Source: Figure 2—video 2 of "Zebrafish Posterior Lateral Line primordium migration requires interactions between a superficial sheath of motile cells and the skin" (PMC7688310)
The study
The authors image the primordium (PLLp), a group of 100–150 cells that migrates along the embryo between skin and somites, and examine its flat superficial cells, which lie between the skin and the deeper cells forming epithelial rosettes (protoneuromasts).

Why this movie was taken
It follows nuclear positions in one migrating PLLp. It is a computer rendering of segmented nuclei, not raw microscopy; the source was probably a DiSPIM time-lapse of a ~32 hpf Tg(cldnb:lyn-egfp);TgBAC(cxcr4b:h2a-mcherry) embryo (membranes, nuclei). No treatment is mentioned. Panels: A, all nuclei in 3D, with a box covering 40 µm lengthwise around the central protoneuromast; B, cross-section of the box; C, centroid tracks of the nuclei in B; D–F, progressively accumulating centroid heatmaps for superficial nuclei (D), protoneuromast nuclei (E) and both (F), corrected for drift and rotation, with the central apical constriction at 0,0. Purple/magenta, superficial; green, protoneuromast (labelled "Neuromast"); gray, other. 120 timepoints, 1 min apart (2 h); no printed clock, axis units unlabelled.

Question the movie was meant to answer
Where are the nuclei of the two cell classes in cross-section, and how do their positions behave over time?

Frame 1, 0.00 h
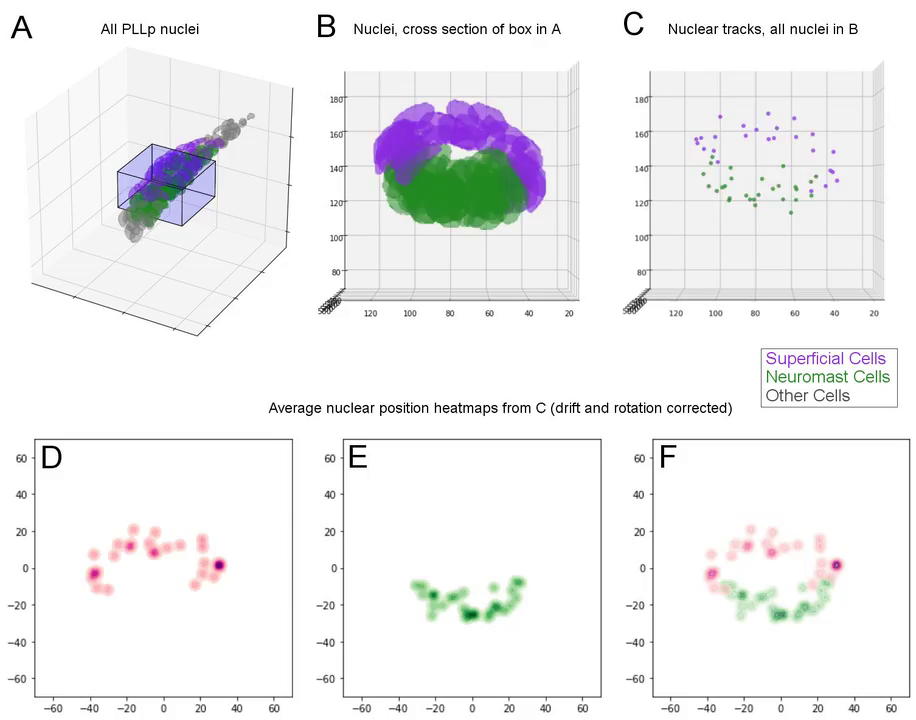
The posterior lateral line primordium is a cohesive group of 100–150 cells that crawls tailward between skin and somites and deposits neuromasts. Other work shows that it follows Cxcl12a through Cxcr4b, while FGF signalling behind the Wnt-active leading zone drives deeper cells to constrict apically into rosettes, the protoneuromasts. Flat superficial cells lie between these rosettes and the skin. The experiment asks whether the two classes occupy distinct layers, and whether their nuclei hold those positions during migration.

At the start, the layers are already separate around the central protoneuromast. Superficial nuclei arch over the skin-facing side and down both flanks, while protoneuromast nuclei form a bowl beneath, all below the apical constriction at 0,0. That fits wedge-shaped epithelial cells with narrow apices meeting at the constriction and nuclei held basally. The nucleus-free space between the layers is therefore probably filled by the protoneuromast cells' apical cytoplasm and by thin superficial cell bodies, which a nuclear rendering cannot show. The classes come closest at the flanks, where their centroids slightly intermingle, partly because 40 µm of tissue length is projected together. With one timepoint accumulated, dense heatmap spots mean overlapping nuclei, not yet stable positions.

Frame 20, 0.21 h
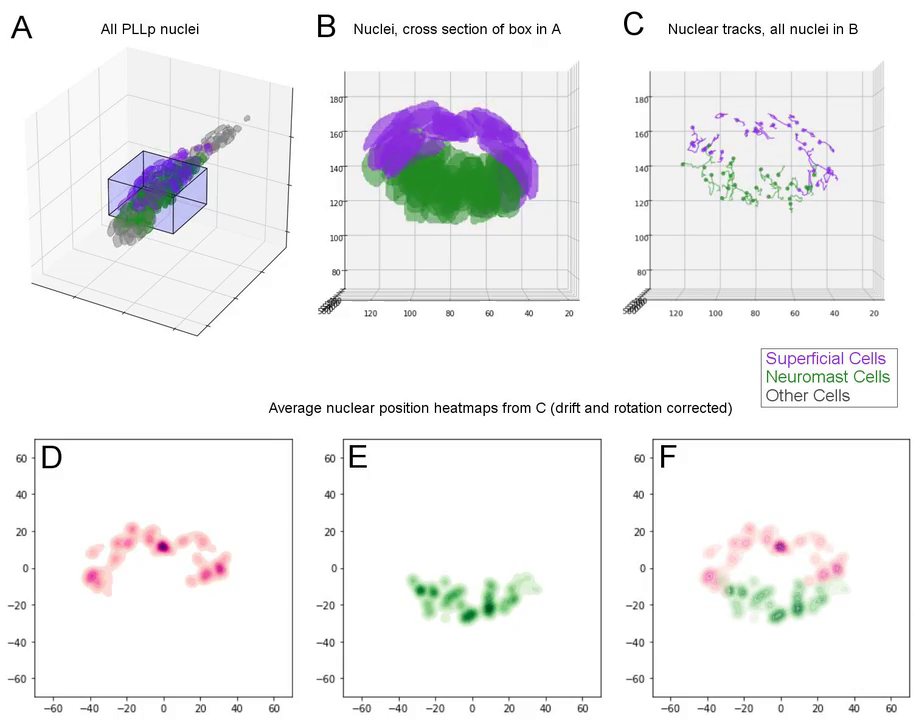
The primordium carries its two layers tailward together, and over these 13 minutes its nuclei shift within their own layers without visibly changing places. The cell group, and the box following the central protoneuromast, advance along the migration axis, while most cross-sectional tracks stay short and wavering. Neighbouring tracks share some drift, so part of this motion is probably the whole tissue shifting or rolling. The corrected heatmaps still show a superficial arch over a basal protoneuromast bowl, with the region around the apical constriction free of centroids.

The flank is looser than the centre: at least one protoneuromast nucleus moves outward there, adding faint density to the bowl's edge but staying beneath the superficial layer. Tissue flexing or cell rearrangement could explain it. By contrast, denser spots near the midline suggest nuclei lingering there, though overlapping nuclei still contribute. Probably apical anchoring limits where rosette nuclei can go, while thin superficial cells slide over them. Thirteen minutes is too short to establish lasting separation.

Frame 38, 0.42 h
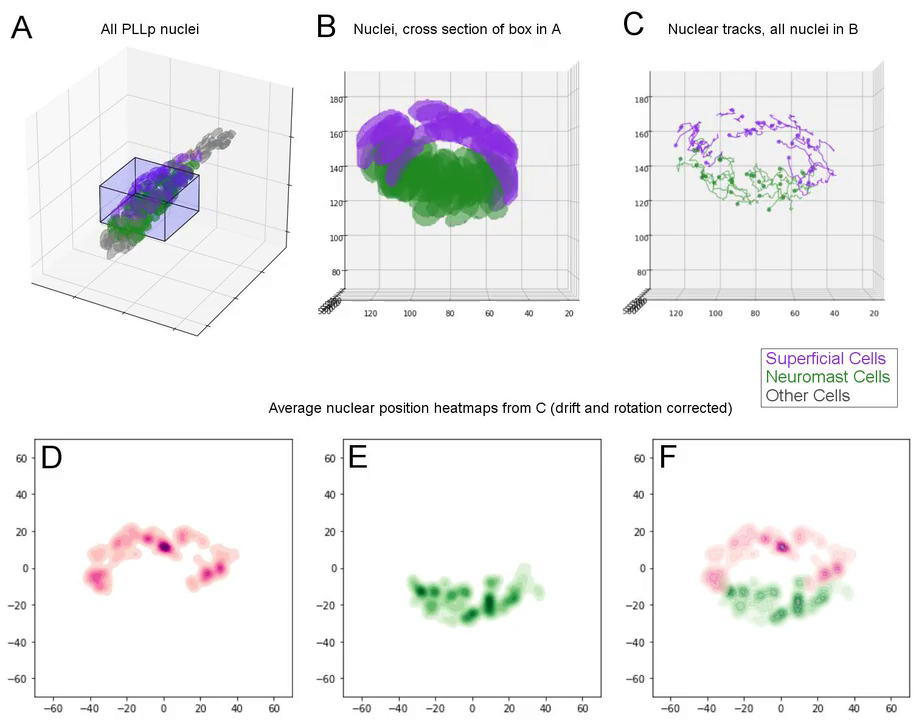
The primordium's two-layer architecture holds as the tissue keeps advancing, even though its cross-section shifts sideways and tilts. Tracks lengthen in similar directions among neighbouring nuclei of both classes, so much of this motion is probably the group drifting and rolling as a unit. After correction, the same superficial arch and protoneuromast bowl remain. Their main dense spots have hardly moved, which suggests that many nuclei keep roughly their own places within the tissue.

One flank stays looser. A protoneuromast nucleus there has climbed in among the superficial nuclei, and corrected density now reaches about the height of the apical constriction, so this class is no longer wholly below the constriction at that edge. In other epithelia nuclei rise apically before mitosis, but this density lies laterally and the constriction region stays empty, so tissue flexing or local rearrangement seems likelier. A notch also opens between superficial nuclei on that same shoulder, so the two classes may be shuffling past one another there. It need not be a break in the layer, since cell bodies are not rendered.

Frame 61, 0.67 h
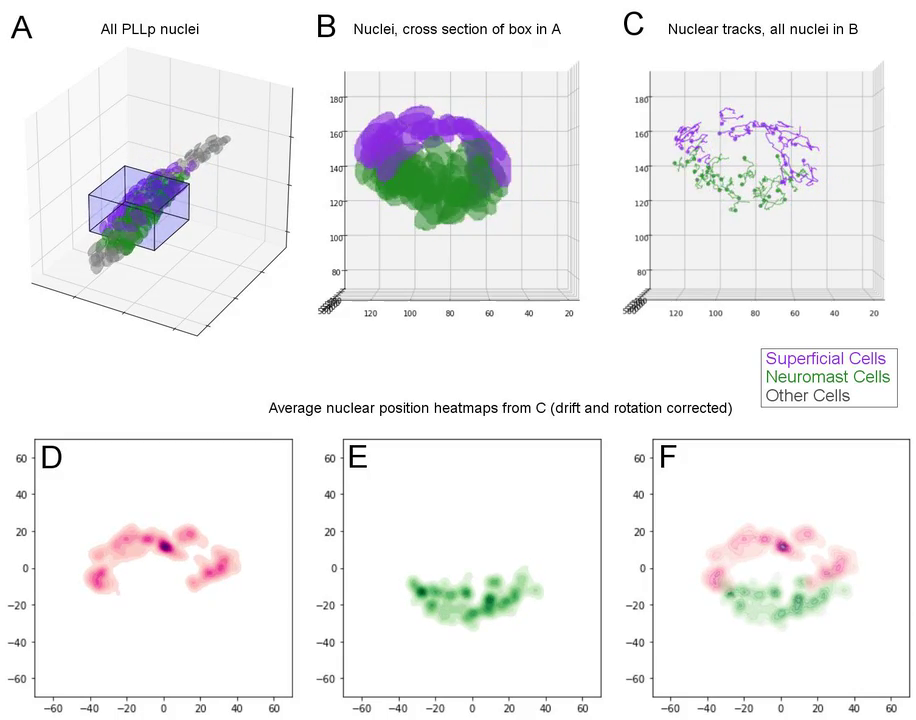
The primordium keeps its two nuclear layers while the tissue rolls, and one protoneuromast nucleus begins to edge toward the rosette's apex. Over these 15 minutes, the superficial flank that had hung lowest swings back up and protoneuromast nuclei on that side rise with it, so neighbours of both classes move together. In the uncorrected cross-section, the nucleus-free space beneath the arch narrows, partly through this tilt and partly because a single nucleus bulges up into it from the middle of the bowl. A faint midline tip of protoneuromast density also appears after drift and rotation correction, ending just below the apical constriction, so that rise is probably not roll alone. It is still too slight to tell a directed apical movement from jostling.

Each class still favours particular places: the strongest superficial spot above the constriction and several spots in the bowl persist, as expected if apical anchoring and close packing limit exchange. Superficial density on the flank is smearing wider, so nuclei there appear to wander more. Where protoneuromast density had climbed at the bowl's edge it goes no higher, which argues against continuing escape from the bowl. The shoulder notch has closed, so it was probably a brief gap between nuclei and not a lasting break in the layer.

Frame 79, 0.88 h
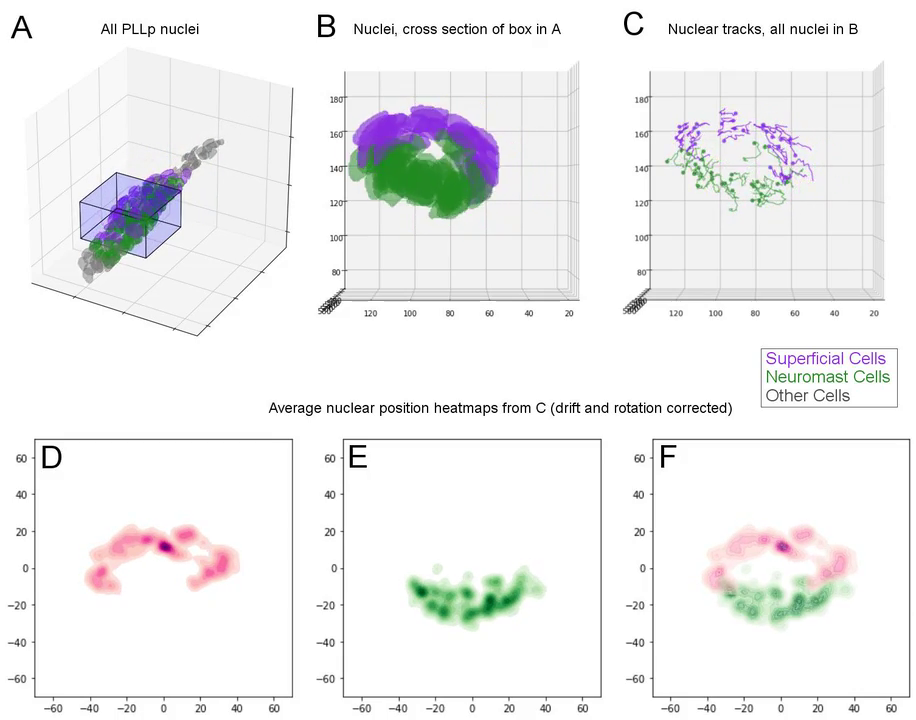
Protoneuromast nuclei now climb to the rosette's apex while the primordium keeps advancing with both layers intact. The nucleus that had begun to rise from the middle of the bowl reaches the underside of the superficial arch by about 0.84 h, and a second joins it from the nearby flank, so two sit side by side there at 0.88 h. The first separate patch of corrected protoneuromast density, at the constriction's height but well to one side, appears from about 0.71 h, so tissue roll cannot account for all of this. The nucleus-free space closes partly and then widens again with both nuclei at its margin, so its size is a poor guide to who has moved apically.

The pace suits an active movement: in the zebrafish retina, directed apical nuclear movements before division take about 14 minutes (PMC2791877). No daughter pair is discernible here, however, and a nucleus repositioned by rosette rearrangement would look the same.

Most of the class stays basal, and more of the bowl darkens, as expected if rosette nuclei keep returning to a limited zone. The main superficial spot persists, while flank superficial density is spread along the shoulder, so nuclei there seem less fixed.

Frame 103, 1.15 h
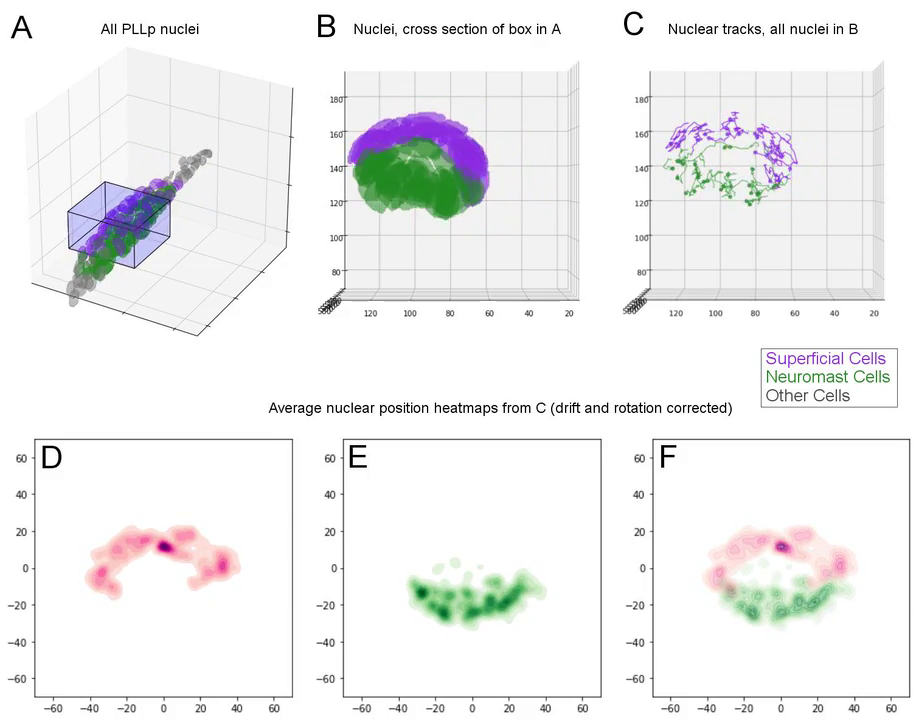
Two protoneuromast nuclei converge on the rosette's apex from opposite sides, while most remain in the basal bowl and the primordium keeps advancing. Of the pair already beneath the arch, one sinks back by about 0.97 h, making its visit brief. The other stays. From about 0.89 h a third nucleus leaves the bowl's rim on the opposite flank and travels along the underside of the superficial arch to the midline. By 1.15 h it lies next to the one that stayed, as the long tracks crossing beneath the arch show. Corrected protoneuromast density gains small patches at constriction height, some close to the constriction itself, so these are positions within the tissue and not only effects of roll.

Because the two neighbours arrive from different places, they are not daughters of a division at this spot. Each could be rising before its own division, as in other epithelia, but no mitotic figure is rendered. Rearrangement of the rosette is possible too, as is recruitment to its centre, where other work places the hair-cell progenitor (PMC13405218).

Superficial nuclei still cap the tissue, so the visitors approach the outer layer without crossing it. Their central spot persists and one flank spot strengthens.

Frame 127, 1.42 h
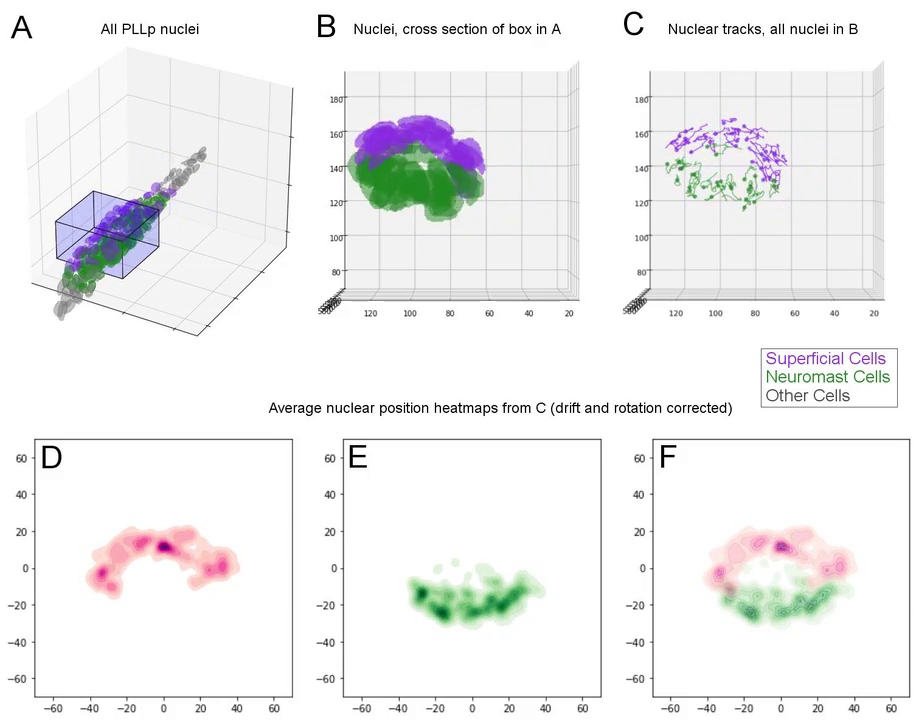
Two protoneuromast nuclei remain beneath the superficial arch throughout these 16 minutes, while the rest mostly hold the basal bowl and the primordium advances. They stay close together near the midline and only begin to draw apart by 1.42 h. The long tracks of their arrival shorten because older positions drop off the display, not because the nuclei leave. The corrected patch nearest the apical constriction enlarges and joins the bowl, as expected if nuclei linger there, whereas the two patches farther to the side grow no further.

One of the pair has now been apical for about 35 minutes, longer than the 5–30 minutes of directed apical movement before division in the zebrafish retina (PMC2791877), and no daughters can be made out. A slow or stalled cell cycle, a central hair-cell progenitor, or a rosette changing shape would all fit; nuclear positions cannot choose between them.

In the uncorrected cross-section, superficial nuclei on one flank now end higher, exposing protoneuromast nuclei beneath them. An accumulated map would barely register so recent a change, so tissue roll, sliding of superficial cells and nuclei passing through the 40 µm box all remain possible. The central superficial spot persists and one shoulder spot strengthens, so some superficial nuclei also keep preferred positions without the rosette's apical anchoring.

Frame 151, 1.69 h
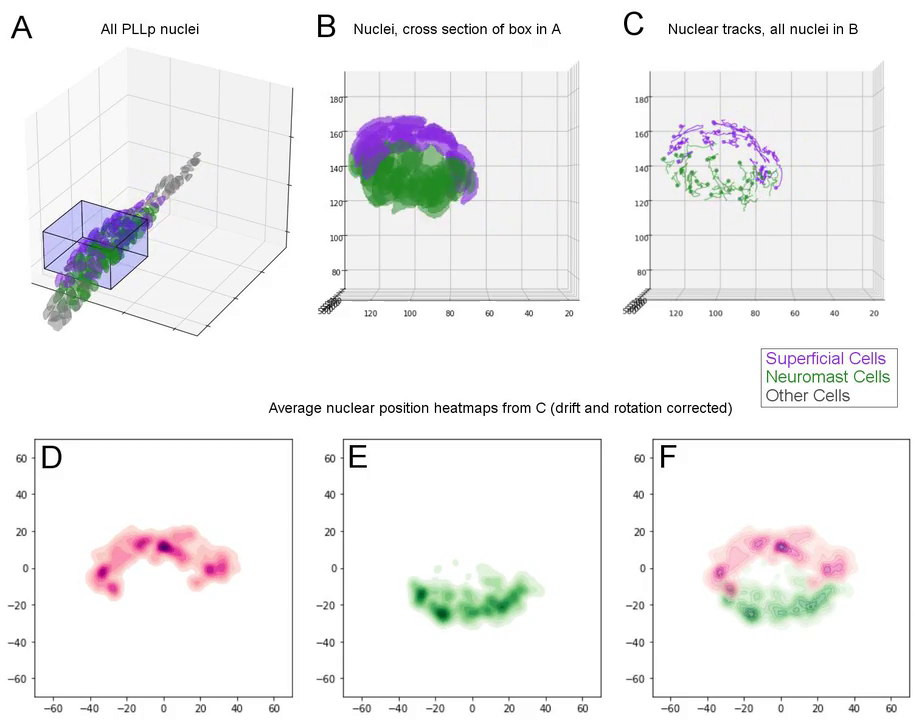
The apical protoneuromast nuclei separate as the group advances. From about 1.44 h one crosses along the underside of the superficial arch and in roughly five minutes reaches a flank, where it settles at the bowl's rim. The other sinks only a little, and near 1.58 h meets another nucleus rising from the middle of the bowl; the two then hover there. Rosette nuclei can therefore both leave and enter the apical zone. Corrected density on one side of the constriction now forms a faint shelf continuous with the bowl, which fits lingering there, while the isolated patches shrink. The strongest basal spots still darken, so most protoneuromast nuclei stay low.

Superficial nuclei again reach down both flanks, and the cap regains its wrap. On the flank where they had ended higher, one superficial nucleus slides down the outer edge between about 1.54 and 1.69 h, overtaking neighbours that shift much less. That is hard to explain by tissue roll, and active crawling of a thin superficial cell is a likely cause, although contraction of the cells around it could also carry it.

The central superficial spot persists and spots on both flanks strengthen, so superficial nuclei keep preferred sites even as individuals travel.

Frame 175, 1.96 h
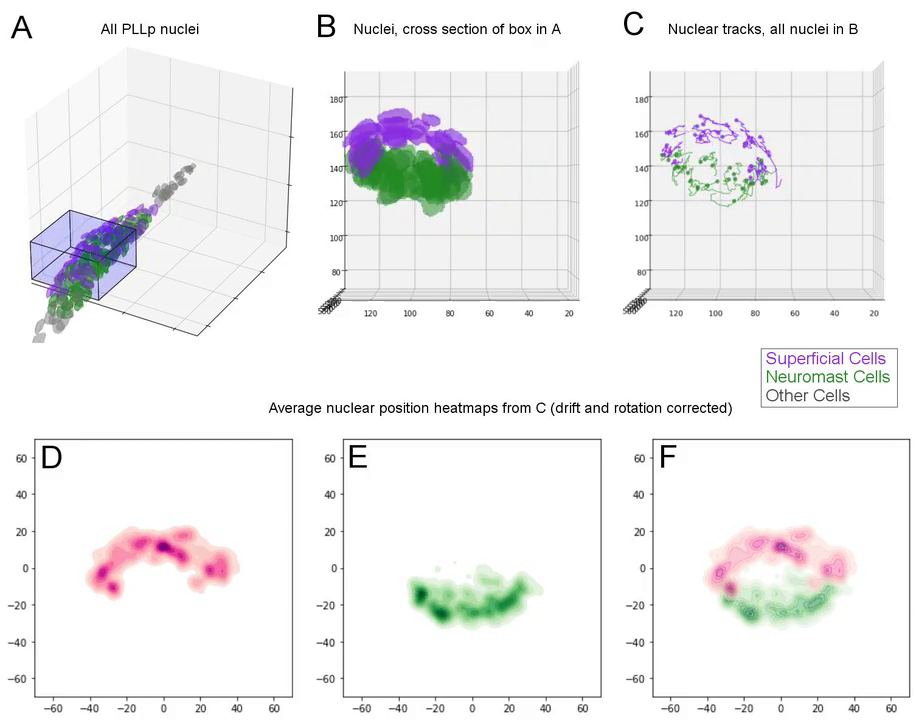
The primordium ends the two hours still advancing with two nuclear layers, having moved roughly 95 µm, judged against the 40 µm box. That is about 48 µm per hour, close to a published wild-type speed of about 50 (PMC10820872). The superficial nucleus that had slid lowest on one flank disappears from that site by about 1.73 h, so the cap shortens there, exposing protoneuromast nuclei. Its last step is too abrupt to tell sliding back from leaving the box. Just inside it, a tight knot of superficial nuclei stays beside the protoneuromast nuclei, so the layer holds its ground at that flank while single members move.

A few protoneuromast nuclei still hover beneath the arch, to one side of the midline. The corrected shelf beside the constriction persists accordingly, while the isolated patches fade as the map is rescaled, meaning few new visits to those places. Some apical positions are therefore brief and others held for many minutes, and neither has been tied to division.

The site above the constriction remains the strongest superficial one and extends sideways, while flank spots soften relative to it. Apical anchoring and packing probably keep most protoneuromast nuclei basal, while superficial cells cover the rosette without joining it. Nuclear positions alone cannot show whether superficial cells drive migration.

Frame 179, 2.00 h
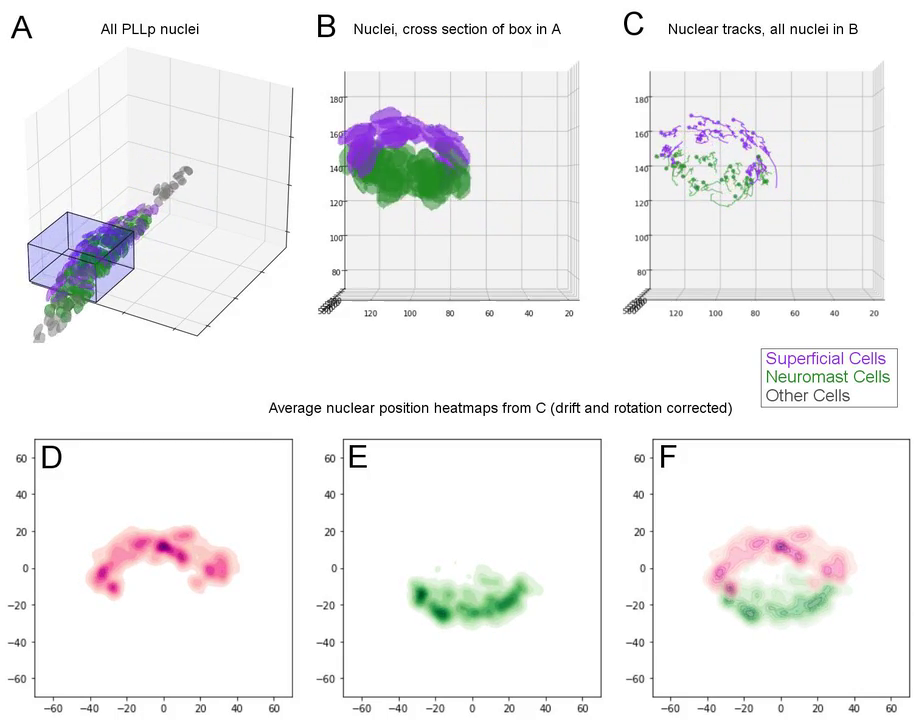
The primordium keeps its two nuclear layers over these last few minutes, with only small local shifts. One small superficial nucleus on the shoulder stops standing apart from the arch, though its centroid is still tracked there, and the lowest basal protoneuromast bulge shortens slightly, probably because the tissue flexes or nuclei pass through the box. The arch still caps the bowl, and the space beneath it stays open.

The corrected maps barely change, but so few added timepoints could hardly alter a two-hour accumulation. Their value is in the whole record: superficial nuclei mostly occupied the skin-facing arch and protoneuromast nuclei the basal bowl, with overlap mainly at the flanks. One side of the bowl keeps a faint, connected shelf reaching constriction height, the trace of the nuclei that lingered at the apex. Stable layering fits a superficial sheet over anchored rosette cells, though the anchoring itself is inferred, and those nuclei show that anchored cells need not keep their nuclei basal.

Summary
The primordium migrates as two associated cell classes: flat superficial cells beneath the skin cover deeper cells organised into apically constricted rosettes. At 0.00 h their nuclei already form a superficial arch over a protoneuromast bowl. The group advances tailward by roughly 95 µm in two hours, and neighbouring nuclei of both classes share drift and roll, most clearly by 0.42–0.88 h. A notch between superficial nuclei appears at 0.42 h and closes by 0.67 h. One protoneuromast nucleus begins to rise around 0.6 h and reaches the underside of the arch by 0.84 h. Another visits briefly, and a third arrives from the opposite flank, so two lie side by side at 1.15 h and stay until about 1.42 h. One then crosses to a flank, while another rises from the bowl. Most of the class remains basal throughout. The arch regains its reach down both flanks by 1.69 h, partly because a single superficial nucleus slides down the outer edge, then ends higher on that side by 1.96 h. At 2.00 h both layers persist. Apical anchoring and packing probably keep most rosette nuclei basal, while superficial cells slide or are carried over them. The rendering shows nuclei only, so neither cell contacts, protrusions nor forces can be seen, and it cannot show which cells power migration.

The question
The movie answers this clearly for one central protoneuromast. Superficial nuclei occupy the skin-facing arch and flanks, while protoneuromast nuclei occupy the basal bowl, as seen at 0.00 h. The corrected maps at 0.42, 1.15, 1.69 and 2.00 h keep that arrangement: nuclei wander locally but the classes remain largely separate. Overlap is mainly at the flanks. Protoneuromast density reaches constriction height only faintly, because few nuclei go there, although some stay for tens of minutes. The maps alone answer less well how long an individual nucleus holds its position, because they accumulate, the box pools 40 µm of tissue, and nuclei can enter or leave it; the tracks help only over their limited history. One primordium cannot show how general this is.

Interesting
First, a few protoneuromast nuclei climb to just beneath the superficial arch, and one stays apical for at least 35 minutes (about 0.84–1.42 h). Two neighbours arrive from opposite sides, so they are not sisters born there. Interkinetic movement, rosette rearrangement or a central hair-cell progenitor could explain this. Confidence is high for the movement, low for the cause. Following each nucleus in the raw movie with cell-cycle and atoh1a reporters, then blocking S-phase, would test it.

Second, superficial nuclei repeatedly occupy a site just above the constriction from about 0.1 h onward. A cell may be held over the rosette apex, although one slow nucleus, or several pausing in turn, could make the spot. Confidence is moderate for the persistence, low for attachment. Mosaic membrane labelling with junction markers, and laser removal of that cell, would test it.

Third, the nuclear cross-section becomes roughly a quarter narrower and a fifth shallower between 0.00 h and 2.00 h, more than the rendering's perspective can produce, while the nuclei of the whole primordium spread over a length about a tenth to a seventh greater. The tissue may be stretching lengthwise, as it does elsewhere when trailing cells slow (PMC13405218), but tilt or fewer nuclei in the box could contribute. Confidence is moderate for the narrowing, low for stretching. Measuring cell number, volume and rosette dimensions in raw data from several embryos would test it.

